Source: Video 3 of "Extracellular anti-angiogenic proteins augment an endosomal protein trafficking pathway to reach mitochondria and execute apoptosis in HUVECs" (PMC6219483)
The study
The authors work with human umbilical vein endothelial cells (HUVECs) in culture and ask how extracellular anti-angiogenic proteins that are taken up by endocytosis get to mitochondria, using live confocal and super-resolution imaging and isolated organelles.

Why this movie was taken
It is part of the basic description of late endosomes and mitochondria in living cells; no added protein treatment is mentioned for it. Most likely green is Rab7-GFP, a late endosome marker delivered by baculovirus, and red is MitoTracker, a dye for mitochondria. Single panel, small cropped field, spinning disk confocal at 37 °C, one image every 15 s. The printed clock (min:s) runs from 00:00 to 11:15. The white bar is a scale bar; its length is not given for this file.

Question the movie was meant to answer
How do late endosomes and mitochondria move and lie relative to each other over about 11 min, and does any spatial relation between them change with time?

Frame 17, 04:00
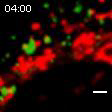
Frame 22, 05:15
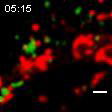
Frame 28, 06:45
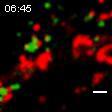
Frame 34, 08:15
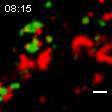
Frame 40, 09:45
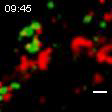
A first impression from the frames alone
A large Rab7 compartment leaves one mitochondrion, sends a tail to another and settles on it. At 07:00 a bright Rab7 compartment appears where a small endosome had sat beside a mitochondrial fragment. At 07:15 it points a tail toward the short mitochondrion, by 07:30 it lies across it, and it stays to the end. The old fragment is left without its endosome. Sequential mitochondrial partners for one late endosome would matter for cargo delivery in this system. Late endosome-mitochondrion contacts are known, but a directed exchange by a large compartment is not explained by the background. The earlier notes estimated a roughly fourfold area gain, so entry from another depth, clustering or fusion must also be considered.

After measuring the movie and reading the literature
Large late endosome enters view beside a mitochondrion
In one event, a large late-endosome body appears in the imaged slice within a minute and rests against a short mitochondrion, but most of its signal has no visible source in the slice, so the movie does not show one endosome swapping one mitochondrion for another.

A late endosome that served one mitochondrion and then another would matter for how swallowed proteins reach mitochondria. The pictures described by the first reader are there, in one event of one movie; neither of the two other movies repeats it. The exchange is not shown. The deciding test, a z-stack, does not exist for this movie.

At 06:45 a small Rab7 spot lies by a faint mitochondrial fragment. At 07:00 a brighter body is in nearly the same place, at 07:15 it has a tail toward the short mitochondrion, and from 07:30 it lies against it to the end. Area grows from 21 to 214 pixels and signal from 1,372 to 25,685 in one minute, then levels off. The gap from green edge to mitochondrion centre falls from 11.8 to 3.9 pixels, then stays at or below 3.1.

The signal gain weakens the reading of a single endosome that moved. Between 07:00 and 07:45 the arc region gains about 18.9k while the rest of the field does not lose green. The neighbouring body is steady, and registration and red sharpness do not jump. So the likeliest source is outside the optical section. Inferred: a pre-existing large compartment slid in and halted. I put this at about 65%.

Several measurements speak against it or limit it. The first step, 06:45 to 07:00, is matched by a 4.3k fall elsewhere, so it could be in-plane movement. A bright endosome 29 pixels away vanished just before. Only two clean disappearances and two small appearances were found elsewhere, none near 25k. The background is clipped, so neither blur before entry nor cytosolic Rab7 can be seen. The old spot disappears where the new body arises, so the spot may have been its tip.

Other parts of the story shrink on checking. The fragment's spot had already dropped out twice. The mitochondrion moved about 4 pixels on arrival, but took similar steps at 00:30-01:00 with no arc present. Endosome-mitochondrion adjacency exceeded a shifted-image null in none of four frames, with a small, unvalidated test. Red signal enters with the compartment; its nature is unresolved.

The paper's text uses Video 3 for endosomes that touch mitochondria and quickly leave, and the figures opened that show the live series display Videos 1 and 2. Rab7a endosomes pausing on mitochondria for over 2 min are published, as are lysosome tethering and untethering cycles. What is left is one ambiguous event consistent with known behaviour. Fast z-stacks with a photoactivated carrier would decide it.

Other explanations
1. The small endosome itself leaves the fragment, grows and docks (reader's reading): about 7%. For: same place within about 4 px, tail direction, no residual spot. Against: 19-fold signal with no in-plane donor for most of it. 2. The small spot was the in-plane tip of the same large, mostly out-of-plane compartment, so a real move from fragment to mitochondrion occurred: about 10%. For: position continuity, flickering spot. Against: equally expected if the spot fused with or was hidden by a passer-by; not testable in one plane. 3. The endosome lost at (78,9.5) travelled unseen to (51,21) in about 30 s (29 px, about 2 um if the bar is 1 um): about 8% as the first-seen body; its 3.1-4.7k fits the 6.4k at f29 better than the final 25k, and it needs further material. 4. Rab7-GFP recruited from cytosol onto a compartment already there: about 5%; not testable because the background is clipped; against it, the shape slides and extends rather than brightening in place. 5. Fusion or clustering of visible endosomes as the whole source: about 2%. 6. Other, including unresolved mixtures of these: about 3%. Focus jump, drift, splice or display rescale: no sign in these frames. Directed targeting versus arrival along a track and stopping in a crowded spot cannot be separated from one event at 15 s.

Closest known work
Nearest for the mechanism: PMC6333918 (opened at passages): Rab7a endosomes in axons pause on mitochondria, apparent contacts over 2 min; same arrest, different cell, no sequential partner in the passages read. Source PMC6219483 (opened): late endosome contact with and quick dissociation from mitochondria in the same cells. PMC7985376 (opened at passages): lysosome-mitochondrion contacts form, last on average 88 s and untether, in neurons. PMC10890933 (opened at passages): early endosome kiss-and-run on mitochondria measured from z-stacks. PMC9437119 (abstract only): mitochondria drive inter-lysosomal untethering via Rab7 hydrolysis. PMC6209448 and PMC5021090 sought, not in the open collection. Left as new: only the possible sequence fragment-then-mitochondrion by one large carrier, which is not demonstrated here.

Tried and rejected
Focus jump, drift or splice at f28-32: no sign. In-plane fusion as the whole source: no donor for the f29-32 gain, though the f28-29 step could be in plane. Arc pushing the mitochondrion: withdrawn as a claim, since similar steps occur at f3-5 without the arc. Red in the compartment as pure bleed-through: not a fixed fraction of green (R/G 0.03-0.9 within the arc from f31, pixel correlation 0.08-0.30), but channel order and dye in late endosomes are unknown; the lower large body also carries red. Cutting of the mitochondrion: no step in its pure-red sum (7,836, 7,417, 7,213 at f30-32); later decline accompanies a fall of red over the whole field. Adjacency above chance: 0 of 4 frames; this test was never shown to detect a known case and has 10-11 endosomes per frame, so it is weak.

